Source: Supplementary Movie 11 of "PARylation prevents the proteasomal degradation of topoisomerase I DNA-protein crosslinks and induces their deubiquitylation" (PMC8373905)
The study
The authors track single molecules of topoisomerase I (TOP1), a DNA-relaxing enzyme, in live human osteosarcoma U2OS cells, and test how poly(ADP-ribose) modification and the proteasome affect TOP1 trapped on DNA by camptothecin (CPT).

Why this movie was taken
It is one of four time courses (DMSO, CPT, CPT + PARGi, CPT + BTZ). The supplement's list prints number 12 twice and omits 11; by order this file should be CPT (100 µM) + PARGi (10 µM), PARGi being an inhibitor of the enzyme that removes poly(ADP-ribose), but the other reading, CPT + the proteasome inhibitor BTZ, is not fully excluded. Cells express TOP1-HaloTag labelled with Janelia Fluor 549 (shown orange); spots report labelled TOP1. Four panels, left to right, are labelled 0, 1, 15 and 90 min of the time course and play side by side. The printed clock runs from 0.00 to 9.98 s over 500 frames (about 20 ms per frame). No scale bar is seen in the frames.

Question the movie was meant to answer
Do the number and movement of TOP1 molecules differ between time points under this combined treatment, and if so how?

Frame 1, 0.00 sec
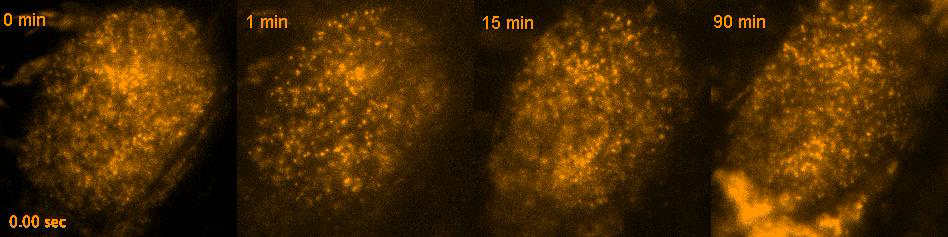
TOP1 relieves the supercoiling that transcription and replication build up. It nicks one DNA strand, holds the broken end through a covalent tyrosine bond, lets the helix swivel, then reseals and leaves. CPT wedges into the nick and blocks resealing, so a normally brief intermediate becomes a DNA-protein crosslink. Cells can tag trapped TOP1 with poly(ADP-ribose), which PARG removes, and can degrade it with the proteasome. If this is the PARGi series, it asks whether trapped TOP1 still clears when the tag cannot be removed; if it is the BTZ series, whether clearance needs the proteasome.

The nuclei have such similar outlines and inner TOP1-rich zones, at least from 0 to 15 min, that they are probably one cell revisited. At 0 min much of the TOP1 forms a haze with few crisp spots, as expected if many molecules move during a 20 ms exposure, and it is concentrated in an interior patch, possibly a nucleolus, where TOP1 is known to accumulate. At 1 min sharp spots stand out against a weaker haze, suggesting that more TOP1 is held on chromatin, although bleaching in the earlier recording could also thin the haze. The same interior zone is still rich in TOP1. Spots remain plentiful at 15 and 90 min, so no obvious clearance appears. The intense signal outside the 90 min nucleus is not chromatin-bound TOP1. Spot persistence will test mobility.

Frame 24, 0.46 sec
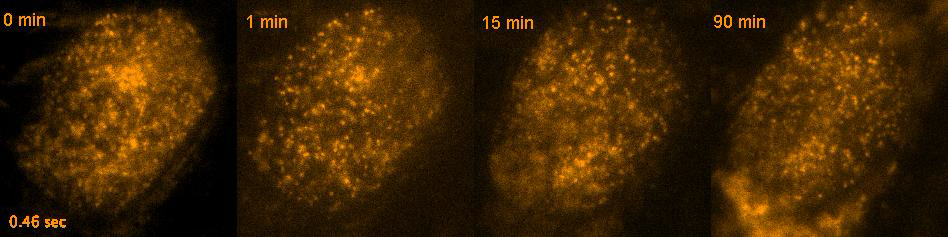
Part of the TOP1 pool is staying put on chromatin, or in something that moves with it, while the rest keeps moving. In the 1, 15 and 90 min nuclei some spots reappear at the same sites across this half second, for example a pair beside the interior patch at 90 min. A freely diffusing nuclear protein would typically travel a micrometre or more in that time, so these molecules are probably DNA-bound. They could be CPT-trapped, but slow noncovalent binding would look the same. Elsewhere the speckle reshuffles between frames, most obviously at 0 min, consistent with a larger mobile fraction, although such crowding makes it unsafe to follow single molecules.

The interior patches at 0 and 90 min hold their positions, so TOP1 remains enriched there even if individual molecules exchange. The signal outside the 90 min nucleus fades steadily and the nuclear haze there weakens, most likely through photobleaching: proteasomal degradation is far too slow to explain it.

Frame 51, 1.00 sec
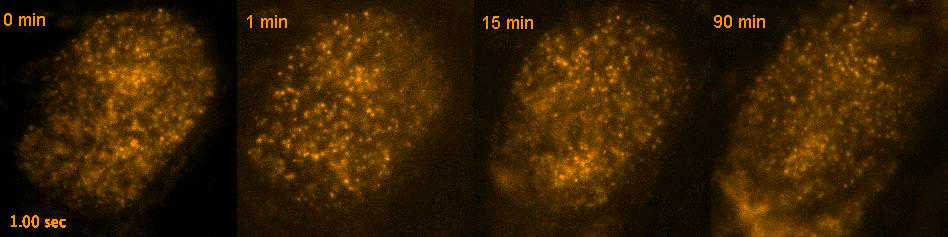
TOP1 in the 0 min nucleus keeps redistributing within a compartment that itself stays put. The interior patch holds its place, but its fine texture changes within about a tenth of a second, as expected if molecules pass through or bind only briefly. Photobleaching, noise and out-of-focus molecules could add to this flicker, and the patch's modest dimming does not show net export.

The 1 min nucleus behaves differently: many spots recur at or near the same sites over this half second, supporting a larger slow or bound fraction soon after treatment. Recurring spots also remain among changing ones at 15 and 90 min, so slow TOP1 has not obviously been cleared.

Interior enrichment is also steady at 1, 15 and 90 min, and at 1 min the patch at the 0 min position is still about 1.8 times as bright as the rest of the nucleus. In other work TOP1 is cleared from nucleoli in response to CPT (reviewed in PMC13221645), so these patches may not be nucleoli, or that response may be incomplete here; no nucleolar marker settles it.

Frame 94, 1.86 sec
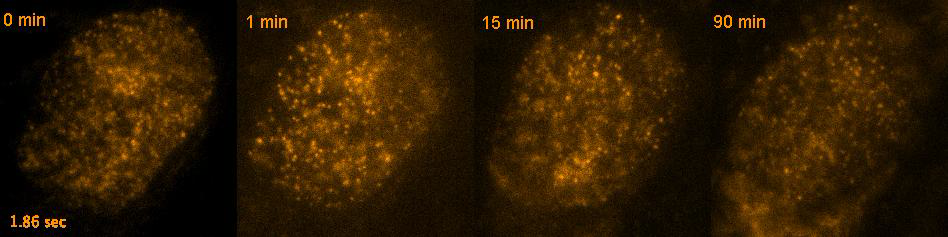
Labelled TOP1 in the 0 min nucleus is still turning over within a stable landscape. The enriched interior patch stays in place for another 0.86 s while the bright grains inside it rearrange between samples, which fits brief binding or passage better than a fixed cluster. Just beside it, a small TOP1-poor area recurs at about the same place, so local nuclear structure probably shapes where TOP1 dwells. A TOP1-poor pocket lies at the matching place in the 1 min nucleus, beside its own enriched patch, as expected if this is one nucleus imaged twice.

At 1 min, spots near one nuclear edge and through the interior keep recurring at similar sites. This extends the evidence for slow or bound TOP1, as CPT trapping would predict, though molecules replaced between samples could look alike.

The interior enrichment persists among changing spots at 15 min. At 90 min the two enriched zones are dimmer but still about one and a half times as bright as the rest of the nucleus. The haze and extranuclear signal dim with them, making bleaching likelier than local release. Discrete spots remain, so trapped TOP1 is not shown to have cleared.

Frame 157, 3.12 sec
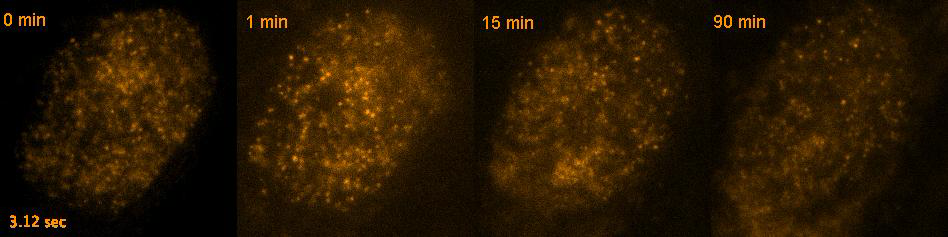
Even in the 0 min nucleus, TOP1 is not uniformly fast. At the lower edge of the interior patch, a bright focus occupies one site from about 1.6 s, is brightest between about 2 and 3 s, and is roughly halved by 3.12 s, while nearby grains reshuffle. Inside the patch, a second, fainter site has been occupied since about 1 s. This qualifies my earlier reading of brief binding or passage: some sites hold TOP1 for more than a second even here. One molecule staying bound or several visiting in turn would look the same, and a loss could be unbinding, bleaching or movement out of focus. The patch as a whole is dimmer but just as enriched relative to the nucleus.

At 1 min, spots along one edge and in the interior still recur near the same sites, so slow TOP1 persists with no clear fall in the number of spots. Enrichment continues at 15 min. At 90 min one of the two enriched zones now blends into the nucleus while the other holds, and the haze and extranuclear signal keep dimming, yet sharp nuclear spots remain. Loss across compartments still favours bleaching over repair or proteolysis, so comparing brightness between panels cannot measure clearance.

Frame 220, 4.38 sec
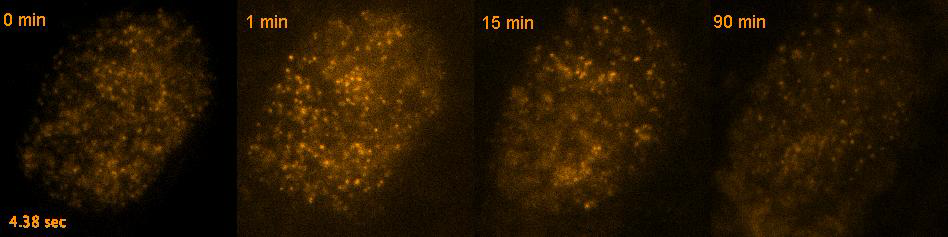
TOP1 at 1 min includes at least one site occupied far longer than free diffusion would allow. Near the nuclear edge, a sharp spot recurs at essentially the same place in every sample from 3.12 to 4.38 s, while many neighbours shift, vanish or are replaced. This site has in fact been occupied since the first frame and became about two-thirds brighter near 2.5 s, as if a second labelled molecule had joined a first. That fits TOP1 held on chromatin, probably CPT-trapped, though stable noncovalent binding or successive visitors could look alike.

A TOP1-poor pocket also stands out inside this nucleus, clearest near 3.8 to 4.0 s and less distinct by 4.38 s. A nucleolus emptied by CPT would be one guess, but the matching place at 0 min was already TOP1-poor beside the patch, so the pocket may predate the drug.

At 0 min the interior patch is harder to pick out in single frames as the signal dims and grains reshuffle, but it is still about 1.7 times as bright as the rest of the nucleus. Enrichment persists at 15 min and in one zone at 90 min. There the haze dims further, yet faint spots remain, so clearance is still undemonstrated.

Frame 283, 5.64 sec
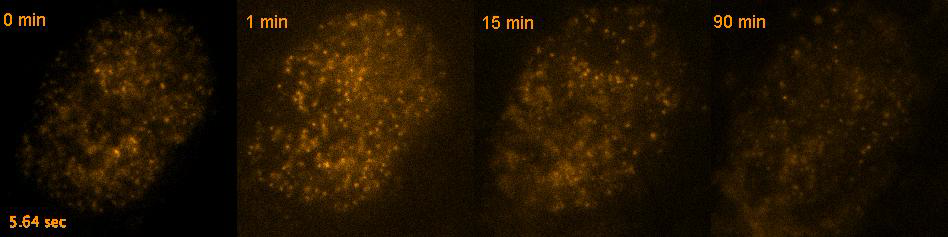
Chromatin at 1 min keeps some TOP1 in place for seconds while neighbouring molecules come and go. The site near the nuclear edge is occupied in every sample from 4.38 to 5.64 s, extending the apparent hold to over 5 s from the first frame. Near 4.5 s its brightness falls in one step, back to its earlier level, as expected if one of two labelled molecules unbinds or bleaches and the other stays. Different dwell times fit a mix of stable CPT-trapped complexes and shorter binding, but bleaching or drift out of focus could end a spot early, and successive visitors could prolong one.

The TOP1-poor pocket is clear again from about 5.2 s, bordered by spots, which favours a real nuclear structure over chance gaps.

The 0 min nucleus also holds some TOP1 for more than a second: a site on each flank of the interior patch is occupied from about 4.5 s to 5.64 s. The patch itself is still about 1.6 times as bright as the rest of the nucleus, and a bright focus appears near 5.5 s in a second TOP1-rich zone on the opposite side of the nucleus. Enrichment continues at 15 min. At 90 min the haze keeps fading while sharp spots remain, so clearance is still not shown.

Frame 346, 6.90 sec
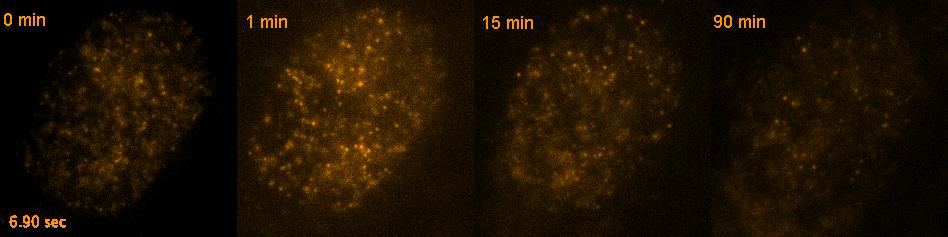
TOP1 at 1 min leaves one long-held site while others stay occupied. The spot near the nuclear edge that I followed from 3.12 s disappears abruptly at about 5.8 s, after nearly 6 s at one place. A neighbouring site along the same edge, clear since about 4.4 s, holds a spot in every sample to 6.90 s. Sudden loss after a long hold fits a few molecules on a stable chromatin complex, probably CPT-trapped, ending by bleaching or release; it does not show repair, and two sites cannot give the trapped fraction.

The TOP1-poor pocket now persists throughout, while spots along its border keep rearranging. A lasting boundary with changing occupants suggests that nuclear structure limits where TOP1 binds.

At 0 min the bright focus in the second enriched zone is gone by about 6.6 s, but both sites flanking the interior patch stay occupied through most of this interval, and a third near the nuclear edge is clear from about 5.7 s. A minority of TOP1 is therefore slow here too, and the patch remains about 1.8 times as bright as the rest of the nucleus. Enrichment remains at 15 min. At 90 min the haze dims further but discrete spots persist, so clearance is still unproven.

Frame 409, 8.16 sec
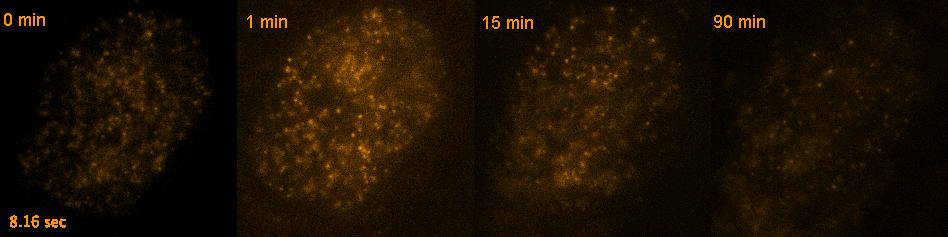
Chromatin at 1 min is still holding TOP1 at particular sites, but some of that binding now visibly ends. Along the nuclear edge, an intense close pair is present from 6.90 to 7.52 s; one member is lost by about 7.9 s while the other stays to 8.16 s. The neighbouring site, clear since about 4.4 s, is also still occupied. The edge site that emptied at about 5.8 s holds a spot again from about 8.1 s, so a site can regain TOP1, and long apparent dwells elsewhere may also join separate visits.

Deeper inside, a focus already present at 6.90 s peaks at 7.52 s and is gone by about 8.0 s. The peak is probably overlapping molecules or a better-focused one. The losses could be release, bleaching or focus drift, so they do not show repair. The TOP1-poor pocket remains recognizable.

At 0 min most grains keep reshuffling, but the sites flanking the interior patch and near the edge still hold TOP1 for much of this interval, and both enriched zones stay well above the rest of the nucleus. Enrichment recurs at 15 min, and sparse spots remain at 90 min in a dimmer nucleus, leaving clearance unresolved.

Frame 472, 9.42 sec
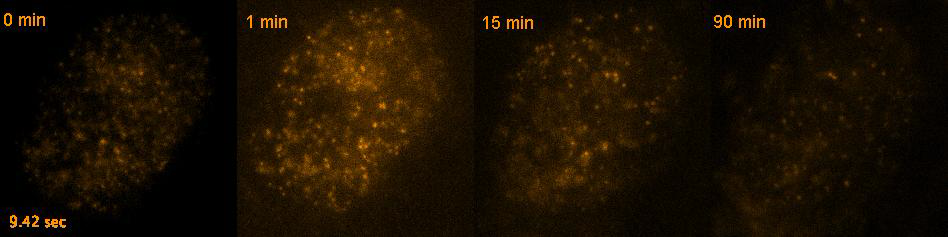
TOP1 in the 1 min nucleus keeps exchanging around sites that hold it for about a second or longer. On the border of the TOP1-poor pocket, one site is occupied from 8.16 s, brightens sharply at 8.36 s, weakens by 9.00 s and is gone by 9.20 s. The brief peak suggests overlapping molecules, and the loss could be release, bleaching or focus drift. The edge site regained at about 8.1 s loses its spot again by 8.8 s, a much shorter stay than its first, while its neighbour has now been occupied for about 5 s. Deeper inside, a close pair of spots recurs near one place throughout, though it blurs at 8.58 s. That fits stable chromatin complexes, probably CPT-trapped, or a site that repeatedly rebinds TOP1. The pocket stays TOP1-poor and is clear again at 9.42 s, so its boundary outlasts the molecules around it.

A spot recurs from 9.00 to 9.42 s at one site in each of the 15 and 90 min nuclei, so slow TOP1 persists in both. The enriched zone at 15 min dims only in step with its nucleus, and at 0 min both enriched zones stand out from a fading background while most grains reshuffle. Ongoing bleaching leaves clearance unresolved.

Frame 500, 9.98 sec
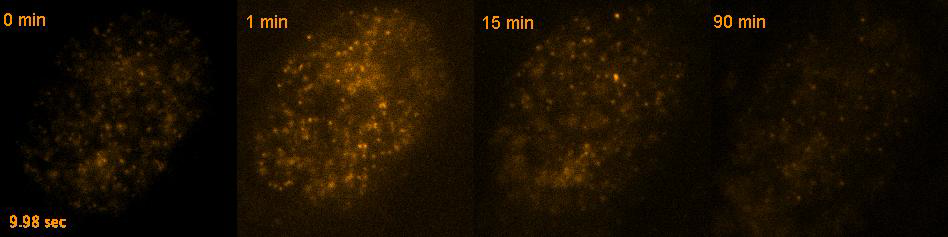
TOP1 in the 1 min nucleus is still held at some sites as others gain molecules. Two bright foci deeper in the nucleus, well away from the TOP1-poor pocket, recur in every sample from 9.42 to 9.98 s; one is the close pair I followed before. On the pocket's border, at or beside the site that emptied by 9.20 s, a sharp spot is distinct by 9.52 s and stays to the end. This fits CPT-trapped complexes and new binding events, though a molecule drifting into focus or serial visitors could look similar. The pocket remains TOP1-poor.

At 15 min, a site occupied at 9.42 s holds a much brighter focus by 9.88 s, probably from overlapping molecules, and the lower enriched area is still visible. At 90 min the 9.42 s bright spot lasts to about 9.8 s, roughly a second in all, and sparse spots remain.

Overall, the movie supports slower TOP1 at 1 min than at 0 min, and some slow TOP1 surviving to 90 min. That would suit impaired clearance, but the study's CPT-only time course also keeps slow TOP1 at 90 min, and bleaching and unknown labelling prevent counting, so the movie alone cannot identify the inhibitor or show that it blocked removal.

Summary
TOP1 nicks DNA, lets it swivel, reseals it and leaves; CPT blocks resealing and traps the enzyme. Each panel is a separate 10 s recording, and matching outlines and inner zones suggest that one nucleus was revisited at 0, 1 and 15 min and probably at 90 min, so trapping or repair between recordings is inferred by comparing panels. At 0 min, labelled TOP1 forms dense haze and grains that mostly reshuffle, although some sites stay occupied for 3 s or more. An interior TOP1-rich patch stays about 1.6 to 2 times as bright as the rest of the nucleus for all 10 s, and a second zone emerges as the haze dims. At 1 min, sharp spots are held at many sites, some for several seconds: one near the nuclear edge lasts to about 5.8 s, loses brightness in steps, empties, and is reoccupied at about 8.1 s. This fits a slow, probably CPT-trapped pool beside exchanging molecules. A TOP1-poor pocket is present from the start. At 15 min both enriched zones last to the end; at 90 min one blends in by about 3 s and the other persists. Nuclear haze falls to about a fifth of its starting level at 0 and 90 min, two-fifths at 15 min and two-thirds at 1 min, most likely by bleaching.

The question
Movement: yes, in this nucleus. Among the 25 brightest spots per frame, the share still in place 0.5 s later, corrected for chance, is about 26% at 0 min, 39% at 1 min, 34% at 15 min and 36% at 90 min. Slow TOP1 therefore rises within a minute of treatment and remains raised at 90 min. The study's DMSO series stays at 13 to 22%; its CPT-only series rises from 21% to 36%, 37% and 31%, though the 15 min value there rests mainly on the first seconds. Higher persistence fits independent bleaching-recovery work in which CPT raised immobile TOP1 from 1-2% to roughly a quarter (PMC13221645). Numbers are unresolved: labelling, focus, haze and bleaching differ between recordings. Because CPT alone also keeps slow TOP1 at 90 min, persistence here cannot be attributed to PARGi or BTZ, and one nucleus per series limits every comparison.

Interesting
First, the interior TOP1-rich zones persist from 0 to 15 min, with one still clear at 90 min, despite CPT, whereas other work describes CPT clearing TOP1 from nucleoli. They could be nucleoli with incomplete exit or dense chromatin with many TOP1 sites. Confidence is high in the enrichment and low in its identity. Add nucleolar and active-transcription markers.

Second, the 1 min pocket stays at about three-quarters of its surroundings while spots on its border change. The matching place at 0 min is TOP1-poor for much of that recording, which argues against a nucleolus emptied by CPT; it is not evident at 15 min. Confidence is high that the pocket is real and low about its identity. Image one nucleus through CPT addition with a DNA marker.

Third, apparent dwells range from under a second to several seconds, and an emptied site can be reoccupied. Some long dwells also occur at 0 min, so CPT may enlarge a slow pool that already exists. Confidence is moderate, because bleaching, focus drift and successive visitors alter dwell. Use sparser labelling, time-lapse illumination with bleaching correction, and catalytically inactive TOP1; washing out CPT should shorten reversible trapping.

